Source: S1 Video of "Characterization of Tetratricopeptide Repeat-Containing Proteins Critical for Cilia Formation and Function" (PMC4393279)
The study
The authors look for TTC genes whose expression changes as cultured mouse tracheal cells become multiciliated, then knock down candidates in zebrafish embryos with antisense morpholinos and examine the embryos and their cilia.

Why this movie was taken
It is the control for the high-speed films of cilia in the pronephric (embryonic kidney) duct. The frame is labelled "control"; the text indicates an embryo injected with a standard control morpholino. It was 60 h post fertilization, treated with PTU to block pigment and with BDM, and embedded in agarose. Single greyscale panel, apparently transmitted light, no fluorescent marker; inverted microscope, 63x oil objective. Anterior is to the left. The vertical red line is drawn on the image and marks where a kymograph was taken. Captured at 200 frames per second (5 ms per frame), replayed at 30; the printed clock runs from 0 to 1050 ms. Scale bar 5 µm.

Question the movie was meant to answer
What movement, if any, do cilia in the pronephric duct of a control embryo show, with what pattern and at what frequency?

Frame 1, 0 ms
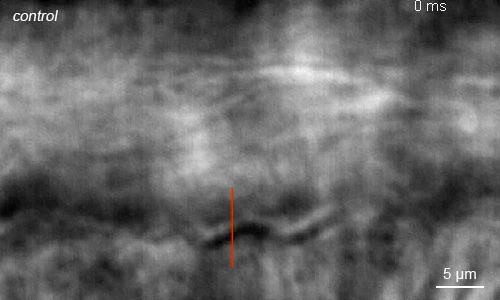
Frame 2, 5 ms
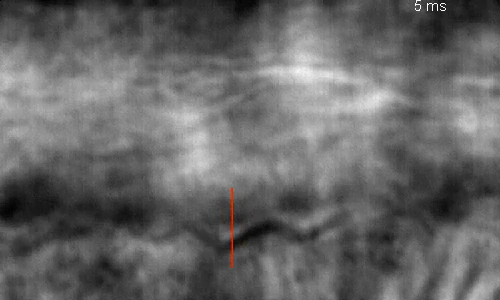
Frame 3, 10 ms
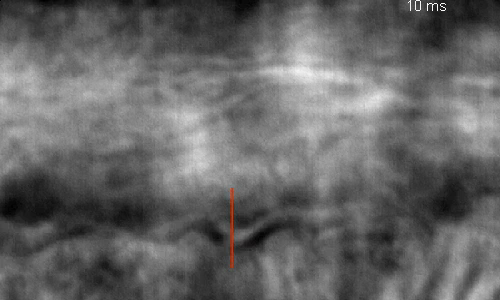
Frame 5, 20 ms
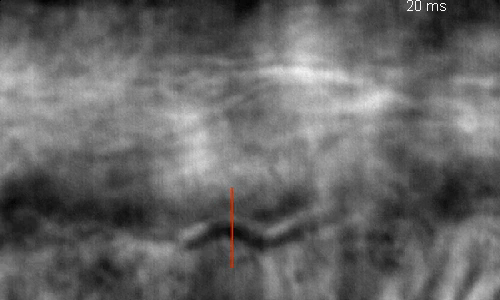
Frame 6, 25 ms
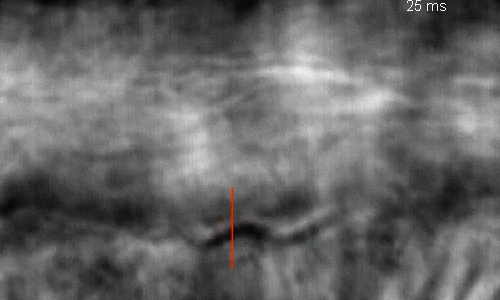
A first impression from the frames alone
Neighbouring cilia share a wave direction but run on separate clocks, about 35 against 38 Hz, and slip without locking. Seen: the anterior wave returns at different phases of the main cilium. Panels 30 ms apart show it clear around 60-270 ms, weak around 300-480 ms, clear again around 660-780 ms and weak around 900-1020 ms. That slow recurrence of about 600 ms fits a 35 Hz beat sampled every 30 ms. The main cilium's recurrence (about 210 ms for 8 beats) gives 38.1 Hz. From the earlier notes, the slip is fairly uniform at about half a beat per 155-185 ms, with no plateau that would show intermittent locking. Inference: fluid coupling through this narrow lumen, over this distance, is weaker than the difference in intrinsic rate. Shared direction would then come from cell polarity rather than synchrony. A single kymograph frequency per duct would miss this variation, which matters when scoring knockdowns.

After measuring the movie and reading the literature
Cilia patches in one kidney tube beat independently
In the one control film available, three adjoining stretches of cilia along a zebrafish embryonic kidney duct send waves the same way (towards the tail) but beat at slightly different rates (35.2, 38.2 and 37.1 per second) and drift past one another without locking.

What could not be tested comes first. There is one control film, from one embryo, lasting 1.05 s; nothing marks cells, basal bodies or depth. Cause and mechanism are therefore untested.

Within that film, the cilia do not share one clock. Fourier analysis of every pixel divides the line of beating cilia into three stretches: anterior at 35.2 Hz, the conspicuous middle one at 38.2 Hz, and a faint posterior one at 37.1 Hz that the first reader missed. The rate changes in steps, and where the first two meet both rates are present in the same columns. Aliasing is excluded for the two stronger waves: their folded harmonics return the same fundamentals.

Cutting the line into nine segments, all six joins inside a patch are locked, while both joins between patches slip, by 3.0 and 1.1 whole beats. The same method thus finds locking where it exists. All three waves travel towards the tail. The reader's numbers were right, but the apparent clear and weak periods are a strobe effect of 30 ms sampling.

Is there hidden coupling? Weak coupling should slow the slip once per cycle. Five of six directed tests show nothing beyond phase noise; right driven by middle gives p = 0.048. Simulations put coupling below about 0.5 Hz for middle-anterior and 0.7 Hz for middle-posterior, less than the mismatches of 2.9 and 1.2 Hz, but 0.3 Hz is not excluded. Against full independence, slow residual phases of the anterior patch correlate at -0.47 and -0.56 with the others, from too few independent points to judge. So 'coupling weaker than mismatch' is supported and 'no coupling' is not proved. Fluid as the coupling agent and polarity as the source of shared direction are inferences.

None of the five morphant films has clean slipping pairs; ttc25 alone shows three intermittent sites at 37, 28 and 26 Hz.

The source paper plots control frequencies from about 33 to 50 Hz, pooled from four embryos, and one kymograph. It calls morphant cilia 'no longer synchronized', implying that controls are; in this film they are synchronised only within patches.

The phenomenon is known elsewhere in zebrafish: frequency patches with local synchrony and stable wave direction in the nose and brain, and spots of different frequency with caudal tilt in the spinal canal. What remains is a measured slip, within-patch locking and a coupling bound in a pronephric duct, which I did not find in open papers. It is a sound, modest new case, and a caution against scoring knockdowns as 'desynchronised' without this baseline.

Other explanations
(a) Weak coupling with intermittent near-locking (about 10% main-anterior, about 30% main-right): main-right slip falls to 0.54 Hz and then jumps to 2.39 Hz near 0.5-0.7 s, with p = 0.048. The right-anterior difference makes the matching excursion while the main residual stays small (0.008 cycles), so a transient change in the right patch is simpler.
(b) Aliasing, contrast change or repeated frames (under 1%): refuted by harmonics and steady contrast.
(c) One continuous cilium changing frequency along its length (under 3%): parts of one cilium cannot accumulate three cycles; segments lock within patches and slip only at borders, and both rates overlap near x = 100-160.
(d) Patches at different depths, on different walls or in different lumens, making small coupling trivial (about 25% as a contributor): no depth or cell labels; untested.
(e) Locking reduced by BDM, agarose, light or temperature (about 20% as a contributor): untested.
(f) A slow shared influence acting on patches in opposite senses (about 10%): suggested only by residual correlations of -0.47 and -0.56, without enough independent points to test.

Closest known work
Nearest: PMC9940908 (opened), eLife 2023, zebrafish nose and adult brain tela choroidea: stable beat-frequency patches, a cell's rate matches its patch, synchrony is local (coherence falls at about 20 um in the nose, about 30 um in the brain), wave direction persistent. Same: patches of comparable size and shared direction. Differs: organ and geometry.
PMC6989091 (opened), eLife 2020, wild-type zebrafish spinal central canal: distinct spots of constant frequency, neighbours at diverse rates, caudal tilt. Same: shared polarity and different clocks in a narrow canal. Differs: organ, shorter single cilia; no phase-slip analysis in the passages read.
PMC4114168 (opened), commentary on PMC4113993 (abstract only): Volvox flagella synchronise when close; outcome set by mismatch, noise and fluid coupling.
PMC11870595 (opened): mouse ventricle domains coordinated within but not between domains.
PMC1781496 and PMC6008050 (opened): searched passages give no pronephric beat-phase data. PMC3555744 (abstract only).
Left as new: direct phase slip across 2 borders, locking at 6 within-patch joins, and a coupling bound, in a pronephric duct. None of my 10 searches found this in open papers; closed papers such as Kramer-Zucker 2005 were not readable here.

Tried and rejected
Aliasing (harmonics reject it). Real waxing and waning of the anterior wave (contrast steady; stroboscopic). Staircase slip between main and anterior (not beyond surrogates or simulation). Main-right near-locking at 0.5-0.7 s (p = 0.048 of six tests; right-anterior makes the same excursion). Slow modulation fitted to raw phase at the slip frequency (0.019, 0.032 and 0.046 cycles, above null medians of 0.0045-0.007 but below null maxima; slow drift dominates that band, so replaced by instantaneous-frequency regression). Correlation of residual phases between patches (-0.47, 0.20, -0.56; too few independent points to interpret). Clean replication in morphants (0 of 5). Automatic scale-bar measurement failed.

